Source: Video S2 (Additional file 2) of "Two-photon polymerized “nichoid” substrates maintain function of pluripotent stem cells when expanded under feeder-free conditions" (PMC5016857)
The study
The authors culture R1 mouse embryonic stem (mES) cells without a feeder layer on laser-written 3-D microstructures ("nichoids"), flat glass or decellularised kidney matrix, and compare pluripotency and differentiation. The cells form clusters called embryoid bodies (EBs).

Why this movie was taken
It belongs to the long-term control culture on flat 2-D glass, without nichoids. LIF was given up to day 3, then withdrawn. The caption gives day 15; the main text links this file to day 19, so the day is uncertain. Live cells in and around EBs were filmed on an inverted microscope with a consumer digital camera (the paper calls matching stills phase contrast). There is one panel and no fluorescent marker; the orange and blue-grey tones do not report a stain. No labels mark the EBs. There is no printed clock or scale bar, and frame interval and pixel size are not given. Of 2360 frames about 472 are distinct, so many are repeats.

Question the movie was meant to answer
Do the cells in or around the EBs change or move during the recording, and if so where and with what timing?

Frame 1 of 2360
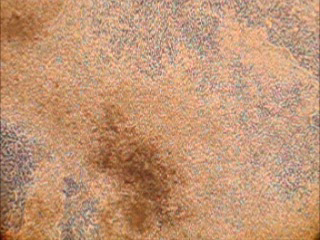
The culture is a late, differentiating population of mouse embryonic stem cells. LIF normally holds such cells pluripotent through gp130 and STAT3, which sustain the Oct4–Sox2–Nanog network. Here LIF was withdrawn after day 3, so for well over a week the cells have been without that signal. In other mES cultures, cells released from LIF in embryoid bodies signal to one another through Wnt, BMP, Nodal and FGF and form derivatives of all three germ layers. Mesoderm often yields cardiomyocytes, whose spontaneous calcium cycling drives actomyosin shortening and rhythmic beating; gap junctions spread the excitation between them. The movie therefore tests whether cells here move, and whether any motion is local, slow like migration or repetitive like contraction.

At the start, the cells have built a crowded, uneven, probably multilayered tissue on the glass. An elongated dense mass, with another at the field's edge, absorbs and scatters more light and is probably the thick core of an EB. Granular cell layers surround it, while smoother areas with a curved border suggest thinner sheets or outgrowth margins. Individual cells are not resolved, and morphology alone cannot assign lineage. One frame cannot show motion, so whether this tissue is contractile remains open.

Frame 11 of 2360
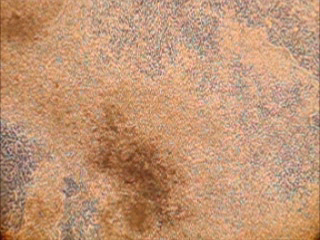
The tissue holds its shape over this short interval. The dense, probable EB core, the surrounding granular cell layers and the curved border of the smoother sheet all keep their positions. Fine graininess varies slightly, but recognisable landmarks do not shift together, so this is probably image noise or compression and is not evidence of shortening.

The stretch is too short to judge a rhythm, and far too short to exclude slow migration. Stillness here fits non-contractile cells. It also fits cardiomyocytes at rest between beats: in other mES-derived cardiomyocytes, cytosolic calcium is low in this phase and troponin–tropomyosin limits myosin's access to actin. Neither calcium nor lineage is reported here, so contractility remains open. This interval does give a useful baseline against which any later local displacement and recoil can be judged.

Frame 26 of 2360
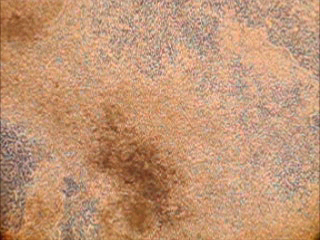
Cells beside the probable EB core contract once in this interval. From about frame 13 the surrounding tissue is drawn inward toward a focus just beyond the core's upper flank. It shortens most near frame 17 and has recoiled most of the way by frame 25. Cells on opposite sides of the focus move in opposite directions and the pull fades with distance, which drift or a compression refresh would not produce. The deep core, the second dense mass and the smoother sheet's margin barely move, so the force is local. It is also slight: the greatest shift is only about 0.2% of the field's width.

The nearest tissue is squeezed while tissue further out is stretched toward it. Contracting cells would do this by tugging on passive neighbours through cadherin junctions and shared matrix. In cardiomyocytes a calcium transient drives such a brief, reversible twitch, but calcium and lineage are not reported here. A single event also cannot show whether the activity is rhythmic.

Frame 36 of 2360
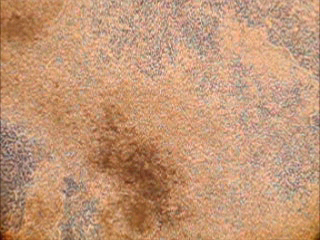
The contractile tissue finishes its recoil and returns to rest. What little inward displacement remained after the contraction fades by the end of the interval. The cells at the upper edge of the probable EB core, the granular layer beyond them and the thinner sheet's curved margin regain the spacing they had before it.

This recovery shows that the pull was elastic rather than a lasting retraction. In other cardiomyocytes, calcium reuptake by SERCA ends cross-bridge cycling, while titin and the stretched matrix help restore resting length; the same is probable here but not measured. Between contractions, the tissue's forces seem near balance. In other adherent cultures, cell–cell junctions and integrin adhesions to matrix and glass bear steady actomyosin tension without visible movement. No second contraction occurs in this interval, so rhythm is still unknown.

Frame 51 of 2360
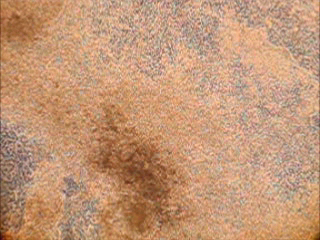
The contractile tissue stays at rest throughout this interval. The cells around the focus on the core's upper flank hold their resting positions, as do the probable EB core, the granular layers and the thinner sheet's margin.

The rest has now lasted longer than the earlier contraction and recoil together. A brief twitch followed by a longer pause is what self-paced cardiomyocytes would show: in other mES-derived cells, the membrane is repolarised and the sarcoplasmic reticulum refills with calcium before the next beat. A single evoked or chance contraction would look the same so far. The decisive test is whether the same cells shorten again at the same place, and how regularly. Neither membrane voltage nor calcium is reported here, so the pacing mechanism and the lineage remain open.

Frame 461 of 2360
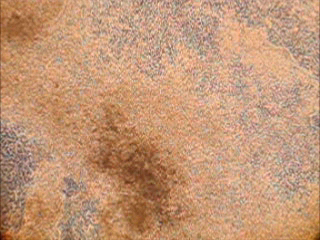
The tissue beats repeatedly. Cells around the focus on the core's upper flank contract and recoil eight times in this interval, near frames 65, 117, 169, 229, 281, 329, 389 and 445, so the first contraction was the start of a rhythm. Beats follow one another by 48–60 frames. Each pulls neighbouring tissue toward the same place by nearly the same amount, then lets it return.

The fixed site and steady recurrence point to a self-paced contractile patch, probably cardiomyocytes. In mES-derived ventricular cardiomyocytes, spontaneous beating depends on L-type calcium channels and sodium–calcium exchange, and is modulated by calcium release and pacemaker current (PMC6042741). None of these is measured here. Control mES-derived cardiomyocytes in one study beat about 43 times a minute (PMC4575154), but without a frame interval this rhythm cannot be compared with theirs.

Beyond the beating, the probable EB core and the thinner sheet's margin stay in place, with no resolvable spreading or retraction.

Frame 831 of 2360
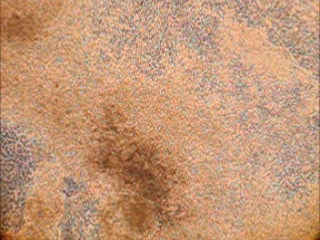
The patch keeps beating from the same focus, with seven contractions near frames 513, 565, 609, 665, 713, 761 and 805. They come 44–56 frames apart, and the tissue is at rest again by the current frame. Cells at the core's edge and the granular cells beyond it shift together, the granular cells more weakly and toward the focus. That is how they would move if tugged passively, although electrical coupling through gap junctions is not excluded.

A typical beat reaches full shortening within about 4–8 frames, while relaxation takes about 8–12. Fast shortening and slower release fit striated muscle: in cardiomyocytes, calcium release switches on cross-bridges quickly, whereas SERCA and sodium–calcium exchange take longer to clear it. Calcium is not reported here, so cardiac identity remains probable.

The probable EB core and the thinner sheet's margin have not been displaced between beats, so repeated loading leaves no resolvable lasting deformation.

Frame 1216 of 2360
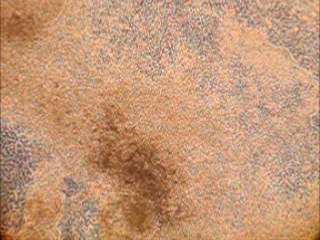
The patch continues to beat, contracting seven times near frames 853, 897, 965, 1013, 1073, 1129 and 1185 before the present rest. The pauses are less even than before: successive beats come 44–68 frames apart. Every contraction still draws tissue toward the same focus on the core's upper flank.

Variable pauses between near-identical contractions suggest that the timing of the trigger varies more than the strength of the response. In other mES-derived cardiomyocytes, pacemaker current and sodium–calcium exchange driven by calcium release speed the depolarisation between beats until calcium entry triggers the next one. Small fluctuations in these currents could shift beat timing here, but voltage and calcium are not measured.

The probable EB core, the outer granular layers and the thinner sheet's curved margin keep their resting positions, so no net migration or lasting deformation is resolved.

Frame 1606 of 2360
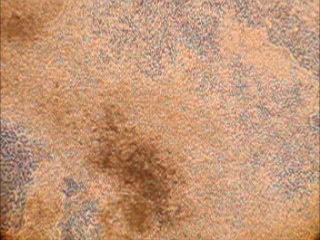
The patch beats on with constant strength. Seven contractions occur near frames 1241, 1301, 1369, 1417, 1481, 1537 and 1589, 48–68 frames apart, and their inward pulls differ from their mean by less than about a tenth. The fine curved strand on the core's upper flank blurs and re-forms with these beats because it lies within the tissue being pulled.

The granular cells beyond the core lose and regain their texture at the same times, and they move toward the focus by less than cells nearer to it. This graded pull fits passive stretching by contractile neighbours. In models of cardiomyocyte clusters on stiff supports, cells with higher calcium shorten while adjacent cells with less are stretched (PMC9299844). Non-contractile neighbours here would probably be stretched in the same way.

Between beats every landmark returns to its resting place, so the deformation is elastic, with no resolvable spreading, retraction or migration.

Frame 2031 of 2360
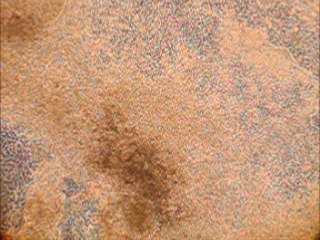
The patch beats a little faster in this interval, with nine contractions near frames 1637, 1689, 1729, 1781, 1825, 1869, 1917, 1969 and 2013. They are 40–52 frames apart, averaging about 47, whereas the previous interval averaged 58. The strand on the core's upper flank disappears and re-forms with them, including just before the current rest, while the deep core hardly moves.

The rhythm quickens without a change in focus or a clear change in pull, so the same patch is probably being triggered sooner. In cardiomyocytes, faster depolarisation between beats would do this, and cAMP, warming or calcium load can all drive it. The movie reports none of these, and the change lies within the range of individual pauses seen earlier, so it may be chance.

The granular layers and thinner sheet's margin keep their resting positions. The beating is now well established; cardiac identity remains an inference from its form.

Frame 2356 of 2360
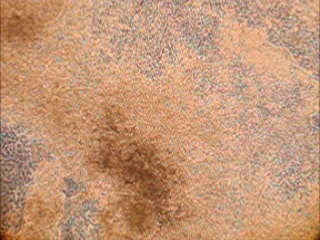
The patch is still beating when the recording ends. It contracts near frames 2069, 2141, 2193, 2245, 2293 and 2353, so the current frame catches the tissue part-way through a beat. The curved strand on the core's upper flank is lost because it is being pulled toward the focus. Recoil has begun, but the recording stops before full rest is regained. Pauses range from 48 to 72 frames, and the longest, before frame 2141, is followed by a beat of ordinary strength.

Rigid glass could help explain why each displacement is so slight: in other cardiomyocyte cultures, stiff substrates resist shortening, so cross-bridges build tension with little movement. The site, direction and strength of the pull match the earlier beats, so the patch shows no sign of fatigue.

The outer granular patches, second dense mass and thinner sheet's margin stay in place, and no large-scale migration or remodelling is resolved.

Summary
Withdrawing LIF removes a signal that sustains pluripotency. In other mES cultures, cells in EBs then diversify through Wnt, BMP, Nodal and FGF signalling, and some become cardiomyocytes that couple calcium cycling to actomyosin shortening. This unlabelled culture forms a crowded tissue: a dense mass, probably an EB core, lies among granular cell layers and a smoother sheet with a curved border.

A patch of this tissue beats spontaneously throughout the movie. Surrounding cells are drawn toward one focus just beyond the core's upper flank, then recoil, 45 times between about frame 17 and frame 2353. Tissue near the focus is compressed while tissue further out is stretched toward it, and the pull fades to nothing by roughly 40% of the field's width. The greatest shift is only about 0.2% of that width. Shortening is fast (4–8 frames) and relaxation slower (8–12 frames). Between beats the tissue returns to the same resting form, with no net spreading, retraction or collective migration.

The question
Yes: cells beside the EB core move, locally and repeatedly. Beats come on average 53 frames apart (range 40–72, variation about 13–14%), with no trend from start to end. The tissue moves for about a fifth of the time and rests for the remainder. The deep core, the second dense mass, the granular layer at the field's edge and the smooth sheet's border stay almost still; the kymograph looks flat because its line misses the focus.

Compression does not explain the motion: cells on opposite sides move in opposite directions toward one point, the far tissue does not change, and the timing is uneven. Two other movies of the series, described as spontaneous beating on glass, show the same convergent pull. With no known frame interval, a rate per minute cannot be given. Cardiomyocytes are the most likely source, since mouse EBs commonly form contractile cardiac areas (PMC10339090), but no marker confirms lineage. Slow movement of single cells remains unresolved.

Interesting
1. The contractile focus lies beside the dense core, not in its depth. This is fairly certain for visible motion, although thick tissue could hide movement along the viewing axis. Cardiomyocytes may form in, or migrate into, the thinner outgrowth. Staining for cardiac troponin T and α-actinin after filming would test this; blebbistatin should stop the beats.

2. Beat timing varies more than beat strength: pull varies by only about 4%, and it does not depend on the preceding pause (correlation near zero). Calcium stores may refill fully even in the shortest rests, while the trigger fluctuates. Confidence is moderate, because only every fourth frame was measured. Calcium imaging at a known rate, with ivabradine to block pacemaker current or ryanodine to disturb calcium release, would separate trigger from response.

3. Granular cells beyond the core move with each beat, toward the focus and more weakly, and no travelling wave is resolved. Passive stretching is likely, but gap-junction coupling is possible. Calcium imaging would show whether these cells fire; if so, carbenoxolone should uncouple them.

